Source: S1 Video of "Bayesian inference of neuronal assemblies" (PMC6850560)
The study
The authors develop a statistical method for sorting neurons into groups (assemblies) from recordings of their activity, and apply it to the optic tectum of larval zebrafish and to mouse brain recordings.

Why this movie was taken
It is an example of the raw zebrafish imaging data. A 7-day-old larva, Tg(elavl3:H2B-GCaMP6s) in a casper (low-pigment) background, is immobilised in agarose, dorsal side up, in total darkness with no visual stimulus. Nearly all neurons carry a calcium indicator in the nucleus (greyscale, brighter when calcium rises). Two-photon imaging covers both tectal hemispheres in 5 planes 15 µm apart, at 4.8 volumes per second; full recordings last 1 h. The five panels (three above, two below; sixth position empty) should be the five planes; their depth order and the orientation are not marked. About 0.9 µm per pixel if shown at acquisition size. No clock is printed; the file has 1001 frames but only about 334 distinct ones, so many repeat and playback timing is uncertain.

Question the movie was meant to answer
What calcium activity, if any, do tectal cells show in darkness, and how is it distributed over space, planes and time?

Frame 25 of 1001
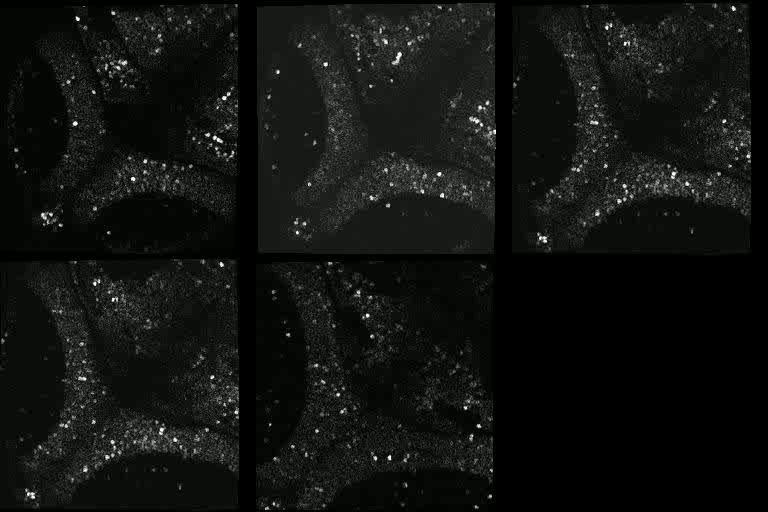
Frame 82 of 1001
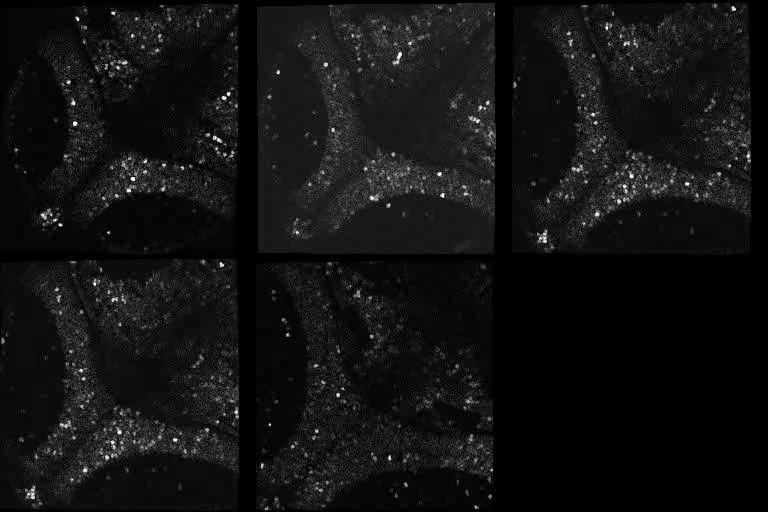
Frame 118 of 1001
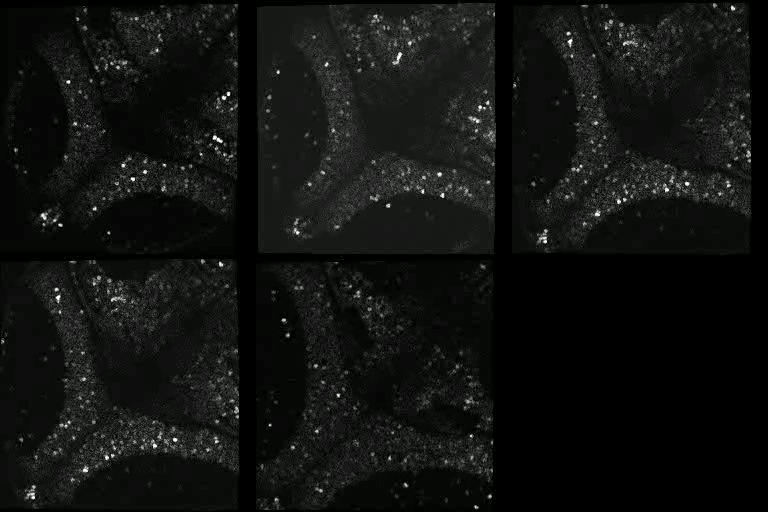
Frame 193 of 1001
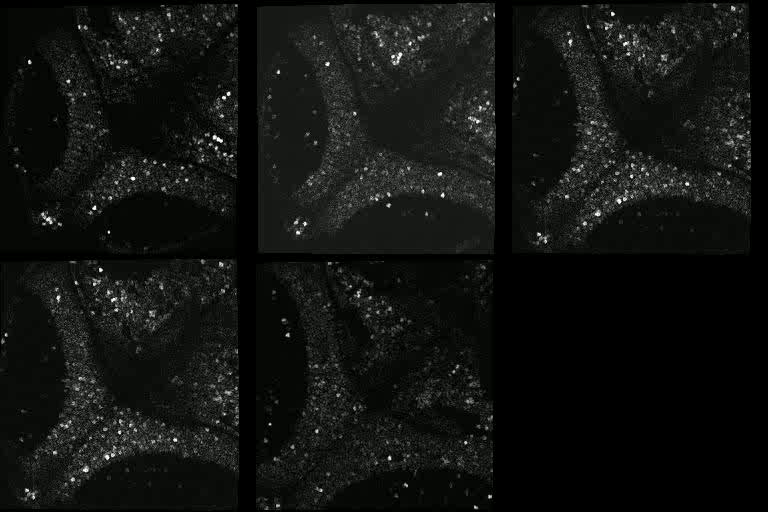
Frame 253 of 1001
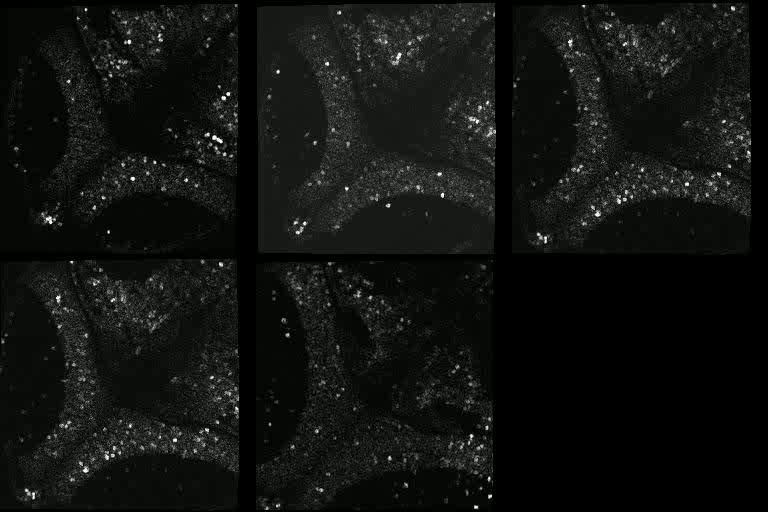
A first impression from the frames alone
The hemisphere that fires most appears to switch slowly, from the first hemisphere early to the opposite one mid-movie. The burst times in the notes are not evenly mixed between sides. Up to about frame 360, clear compact bursts are nearly all in the first hemisphere (25, 44, 49, 82, 88, 109, 159, 221, 253), with one clear opposite burst at 53 and some weaker ones. From about 508 to 763 most are in the opposite hemisphere (508, 525, 532, 556, 613, 627, 677, 685, 693, 705, 723, 757), with few in the first (617, 663, 700, 739). After that the first hemisphere returns (796, 845, 937, 991) alongside opposite bursts. Different assemblies take part, so this looks like a change in excitability of a whole hemisphere rather than one assembly repeating. Inference: a slow lateral state, such as gaze or turning bias or one-sided neuromodulation, could set which tectum ignites. There is only about one switch, so chance clustering is possible.

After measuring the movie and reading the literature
Midbrain sides differ, but slow switch unproven
In one dark-kept zebrafish larva the left visual midbrain is more active early in the clip and the right one mid-clip, but with so few events we cannot tell a slow whole-side state from chance bunching of separate, long-lasting cell groups.

First, what could not be done: eye and tail were not recorded, depth was not measured per hemisphere, and the full hour and other fish are not available. The cause of any lateral state is therefore untested, and the tests of its existence disagree.

The first reader saw tectal bursts mostly on one side early and mostly on the other mid-clip, and proposed a slow change in the excitability of a hemisphere. By Fig 4A the first side is the animal's left.

What is seen: the imbalance is real in this one clip. Among 23 detected bursts, right to left is 1:7 in frames 1-360 and 7:2 in 508-763; mean activity of 864 nuclei agrees, and the right leads in 5 of 5 blocks in 501-750. A single clean switch is not seen. The right leads briefly at 351-400, then the left gives its largest burst at about 472-505, which the reader's list omits. The number of reversals depends on the cut-off: eight, four or two. The fourth panel copies the third, so four planes are shown.

What is inferred: the simplest account is that separate, long-lasting, one-sided assemblies bunch by chance. The left-right difference is no slower than a single patch of tectum, and distant groups on the same side do not wax and wane together more than groups on opposite sides (0.047 against 0.048). Shifting assemblies independently in time reproduces the contrast (p = 0.41), and only 8 of 14 right and 9 of 15 left assemblies change in the expected direction (p = 0.83).

Against this, assemblies defined after removing slow changes make the contrast unusual in all three versions (p = 0.005-0.02), and in one version the sides differ with the assembly as unit (p = 0.007; others 0.08, 0.59). One grouping can hide a shared state and the other can invent it. An earlier argument, that two right-sided groups carry the effect, fails when groups are removed evenly in both directions (0.193 of 0.246 remains). Sensitivity is limited: a state of about the observed size would be found in only some trials. Slow drift also remains possible.

In S3, 62 assembly peaks show no side persistence, a weak test. Posterior regions show no matching difference at zero lag.

The source paper reports compact, one-sided, sustained assemblies, and Fig 6A shows both sides interleaved. One-sided assemblies tied to turns and an oscillating hindbrain gaze circuit are known. Verdict: a real imbalance, probably known assembly behaviour sampled too briefly; a slow hemisphere state is unproven but not excluded.

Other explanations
1. Slow whole-hemisphere excitability state, any cause (about 25%). For: high-pass surrogates, R cells rising in all four planes. Against: no extra same-side slow comodulation on the grid, no significance with raw-trace assemblies, no repeat in S3. Cause untested: no eye, tail or neuromodulator record.
2. Gaze or hindbrain-oscillator state (a subset of 1, about 5%). Such alternation exists, about 20 s period (PMC5608914). R-L of the posterior regions in view does not follow tectal R-L at zero lag (r = 0.00, p = 0.99; smoothed r = -0.22, and -0.26 at a 40-frame lag, neither tested). Those boxes are not the identified oscillator and the movie's clock is unknown.
3. Slow depth drift, bleaching or expression change (about 10%). x-y drift is at most 0.35 px but frame similarity changes steadily through the clip. Depth was not measured per hemisphere. Linear detrending removes about a quarter of the contrast (0.246 to 0.181), so a linear trend is not the whole cause.
4. Observer selection (contributory): the list omits the largest L burst, and panel 4 repeats panel 3.

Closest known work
Nearest: PMC6850560 (source, opened): same experiment; one-sided, sustained, mostly ipsilaterally linked assemblies. Different: no account of side dominance over time. PMC6021757 (opened): review; compact spontaneous assemblies preceding turn-like tail flips lay in the contralateral tectum in 93% of cases; one-sided events, not slow dominance. PMC5608914 (opened): antiphase gaze-tuned hindbrain oscillator, about 20 s; its effect on tectal sensitivity is posed as an open question. PMC4841782 (not opened, search opening only): alternating runs of left and right turns, ARTR. PMC8075578 (opened): no match for hemisphere terms. Left as new, if real: only a slow bias of one whole tectum, which is not established here.

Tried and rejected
My earlier claims that two clusters carry the effect, and that the lead reverses several times without qualification, did not survive a check. Runs test on burst order: null. Grid-unit shifts: significant, but they split assemblies spanning several units. Raw-trace clusters may absorb a shared slow state and so hide it; high-passed clusters may split sustained assemblies and so inflate it: neither null is decisive. First panel 3/4 comparison used a wrong x offset and gave 0.026, corrected in a check. Checks failed and were rerun. Playback clock unresolved: half-decay is about 5 kept frames, some 3 distinct frames, fast for nuclear GCaMP6s at 4.8 Hz, so the clip may be subsampled (inference); no seconds are claimed.

